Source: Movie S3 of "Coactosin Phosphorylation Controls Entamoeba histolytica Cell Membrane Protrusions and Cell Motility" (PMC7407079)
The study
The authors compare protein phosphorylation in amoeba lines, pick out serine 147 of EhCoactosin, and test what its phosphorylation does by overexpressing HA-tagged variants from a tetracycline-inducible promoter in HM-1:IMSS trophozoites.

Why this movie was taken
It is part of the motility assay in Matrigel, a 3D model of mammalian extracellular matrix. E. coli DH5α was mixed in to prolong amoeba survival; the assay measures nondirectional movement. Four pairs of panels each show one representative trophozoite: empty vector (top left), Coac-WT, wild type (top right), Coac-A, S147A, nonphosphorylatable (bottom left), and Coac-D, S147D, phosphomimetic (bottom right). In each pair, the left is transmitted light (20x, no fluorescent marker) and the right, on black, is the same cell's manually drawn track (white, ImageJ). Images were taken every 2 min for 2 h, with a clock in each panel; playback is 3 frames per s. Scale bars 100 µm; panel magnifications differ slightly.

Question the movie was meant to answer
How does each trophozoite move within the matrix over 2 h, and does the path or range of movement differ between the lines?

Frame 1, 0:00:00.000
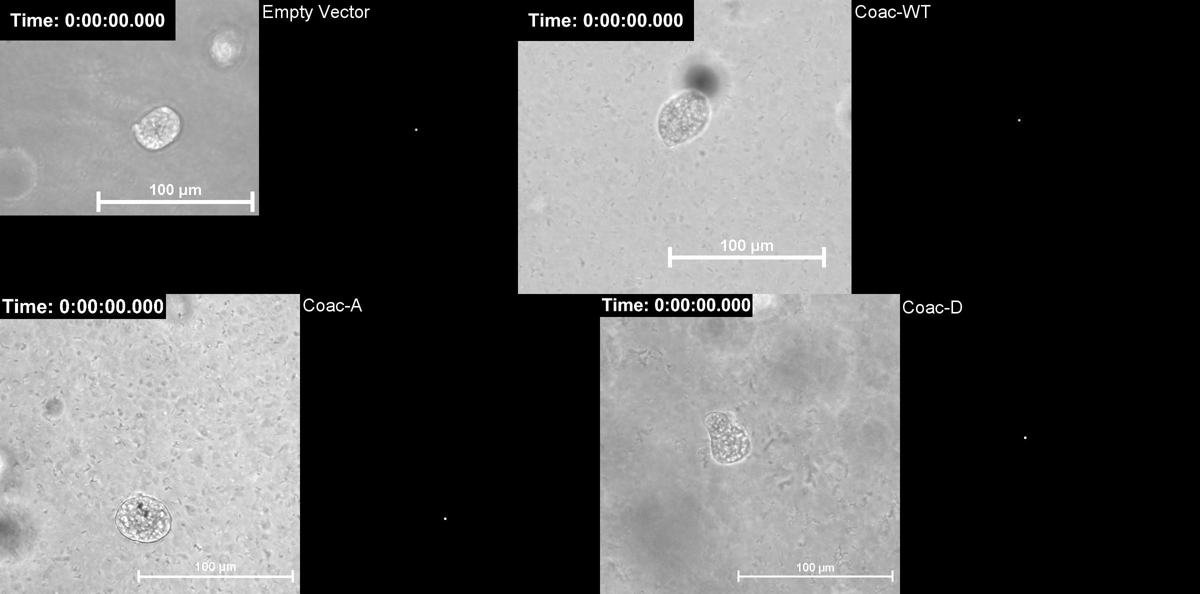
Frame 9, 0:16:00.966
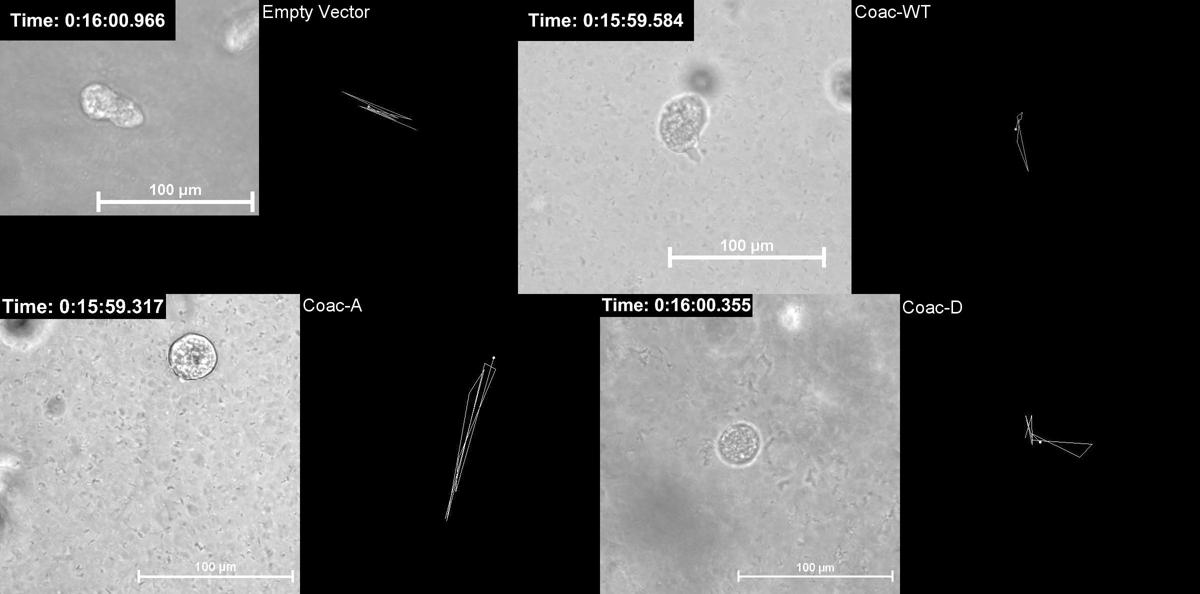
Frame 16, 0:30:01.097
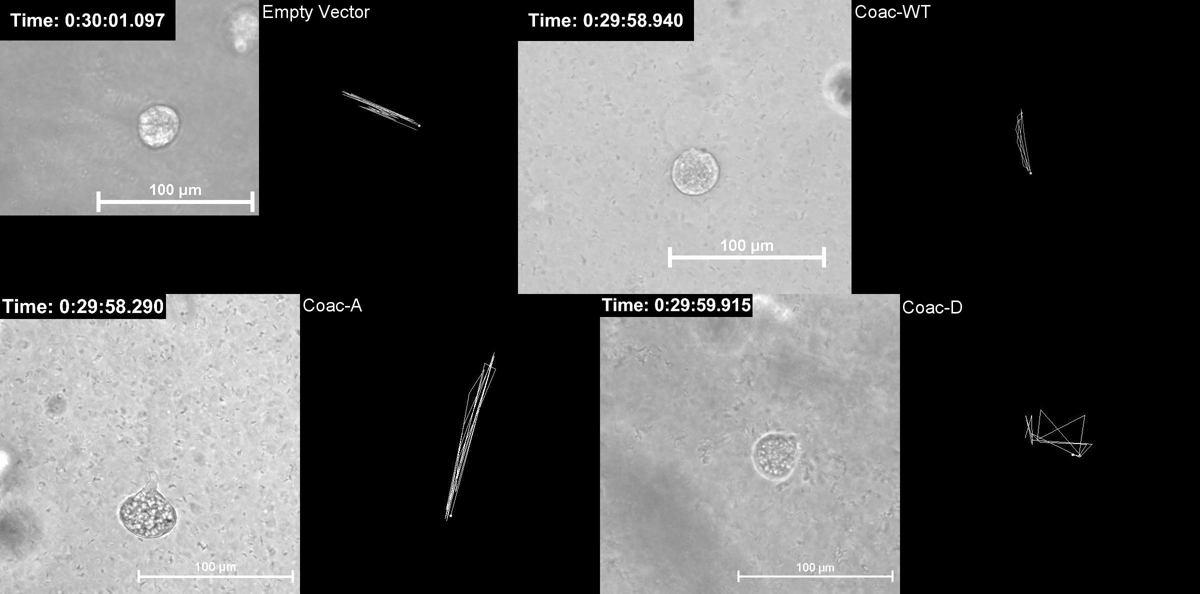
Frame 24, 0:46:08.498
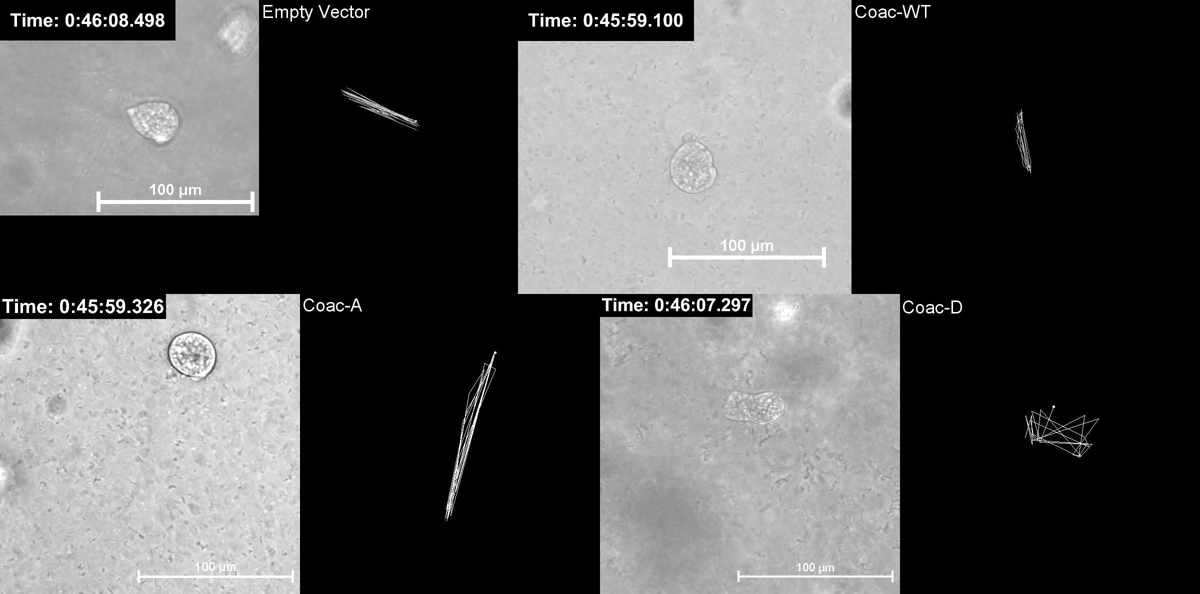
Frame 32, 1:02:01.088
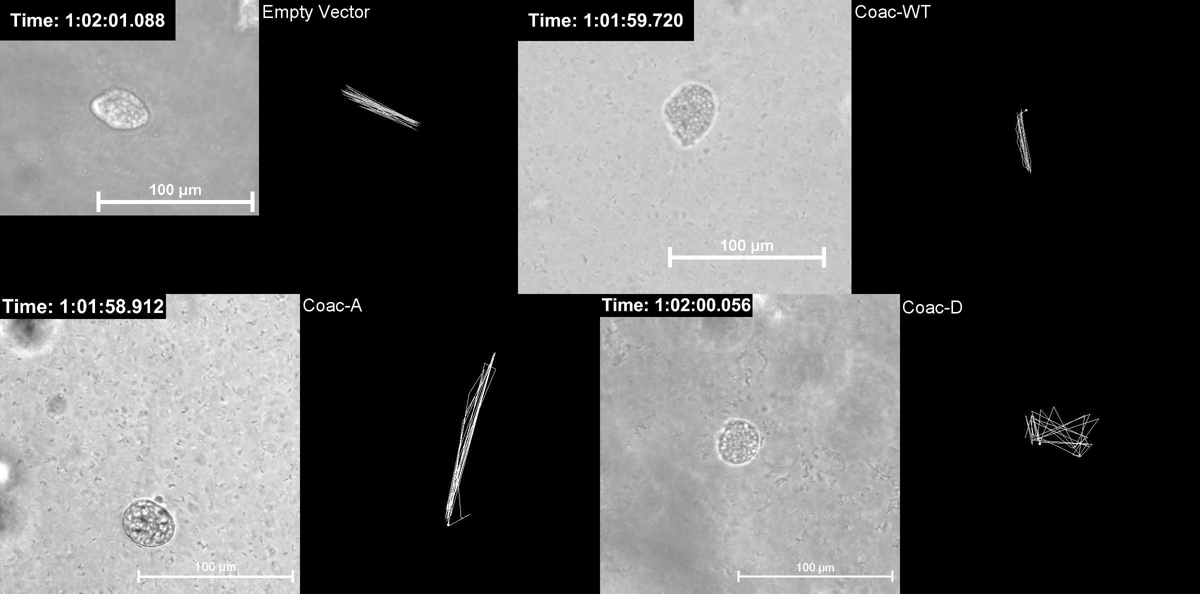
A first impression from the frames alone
The vector cell behaves like a near-periodic oscillator, with long stretches of strict end-to-end alternation broken by phase slips. In the frames shown, the end the cell occupies follows frame parity for long runs. From about frame 11 to 24 it is at one end in odd frames and at the other in even frames. From about 26 to 31 and 37 to 43 the parity is reversed, and from 47 to 61 it flips back. Around frames 6-9, 25, 32-35 and 45, between runs, the cell is caught near mid-route. Random reversals would lose this parity quickly. A repolarisation cycle close to 4 min (two samples), or a faster cycle aliased onto it, such as about 80 s, would give alternation with drifting phase and mid-route episodes. The parity pattern is seen in the frames; the internal or cavity-set rhythm is inference. If it holds, reversal is clock-like or set by transit time, and the tracked path length is a sampling artefact.

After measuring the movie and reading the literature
A trapped amoeba shuttles back and forth almost rhythmically
One amoeba trapped in gel was in the opposite half of its 55-micrometre path in 55 of 60 pictures taken two minutes apart, far more regular than memoryless turning allows, though the pictures are too sparse to prove its true beat.

First, what could not be tested: pictures two minutes apart cannot fix the true period, and neither other movie shows cells in gel.

What is seen is firm. The vector-control amoeba runs along one straight 55 µm route. Segmented in all 61 frames, its positions match the authors' track at r = 0.999. It is in the opposite half in 55 of 60 successive intervals, where memoryless switching gives at most half. Alternation runs last up to 18 frames, broken near 7-8, 25-26, 34-36 and 44-45, with the cell then often caught mid-route. The reader's observation holds, and background, brightness and neighbour checks exclude an imaging artefact.

How clock-like is it? In a transit-plus-dwell model the half-cycle is about 123 s with 12% variability, and very irregular dwells reproduce the spectral peak in at most 0.7% of runs. But the spectrum is no sharper than a noisy alternator's (P = 0.60). So the beat is regular yet loses phase; an internal clock is not shown. The other three tracked cells also have peaks above noise (P = 0.0003-0.002); the untracked neighbour does not (P = 0.29). With one cell per line, genotype, route and individual cannot be separated.

The slow reading, near four minutes, is favoured but not proved. An 80 s cycle would need at least 1.3 µm/s on average, against a maximum of 0.99 on glass and about 1 µm/s published. Against this, fast half-cycles still take 15 of 100 accepted fits, and Coac-A seems to need 1.3 µm/s while moving. In Coac-A, the leading cap points to the next movement in 11 clear frames and not in 1, with 9 ambiguous, read by eye and unblinded. This disfavours a three-minute cycle in that cell only.

The likeliest cause is a dead-end track: run, stop, round up, repolarise, return. The walls and the delay are inferred. Coac-WT's apparently slower beat on a shorter route hints that transit time is not everything, but may be aliased.

The paper says the cells move back and forth in the same region, and Fig 6 plots range without time; Fig 5 and Text S1 add no timing for this assay. The nearest result is quasi-periodic migration of cancer cells on short lanes (PMC7153896). What remains new is the timing in a parasite in 3D gel, resting on one well-measured cell. Imaging every few seconds in cavities of known length would settle it.

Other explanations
1. Fast cycle (about 80 s) aliased by sampling: about 15%. For: 15 of 100 accepted vector fits, CV about 0.08. Against: required speed. It would still be a regular shuttle.
2. Autonomous fixed-period internal clock: about 8%. For: low CV. Against: phase slips, AR(1) P = 0.60, different apparent periods in different cells; but one cell per line.
3. Transit plus strongly random dwell (CV 0.5 or more): about 4%. Best case (60 s + 60 s) reaches the peak in 0.7% of runs for the vector, 1.3-1.7% for the others, 13% for the neighbour; pure memoryless reversal under 1%.
4. Imaging artefact: under 1%. Against: a check.
5. Selection of tidy "representative" cells limits generality. Fig 6A shows line bundles in several vector and Coac-A cells, without time.
6. Reader's claim that path length is a sampling artefact: not supported at about 4 min, when most traverses are captured (2368 µm), but it would hold under rival 1. The paper plots farthest distance, which sparse sampling affects little.

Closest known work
PMC7153896 (passages read): quasi-periodic pole-to-pole migration of MDA-MB-231 cells on short microlanes. Same: runs, arrest at the end, delayed repolarisation, variable period. Differs: mammalian cells on printed 2D lanes, 0.62 µm/min, reversal about 100 min, period growing with lane length, none on 70 µm lanes. It cites a physical model of periodic migration on micropatterns (Camley 2013, not opened).
PMC7407079 (source, passages read): back-and-forth motion, no timing.
PMC6117912 (passages read): E. histolytica on coated lines, about 1 µm/s; no shuttle in those passages.
PMC3499586 (passages read): Matrigel transmigration endpoint.
PMC11302856, PMC12140418: search openings only.
Left as new: timing in one gel-trapped Entamoeba, with looser rhythms in three more. My searches cover only open titles and abstracts.

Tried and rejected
Segmentation failed for Coac-A and Coac-D (locked on the clock box); I used the authors' track markers. First Coac-WT extraction caught the label and was redone; it agrees with segmentation only at r = 0.91. My first p values came from shuffled frames, a weak null; AR(1) and dwell models replaced it. The neighbour's negative result held when re-measured by position. My first polarity count listed nine agreeing frames; a recount gives 11 for, 1 against. Vector shapes could not choose 253 or 228 s. Late clock times are too few to resolve aliases. S1 speeds may include tracking merges.

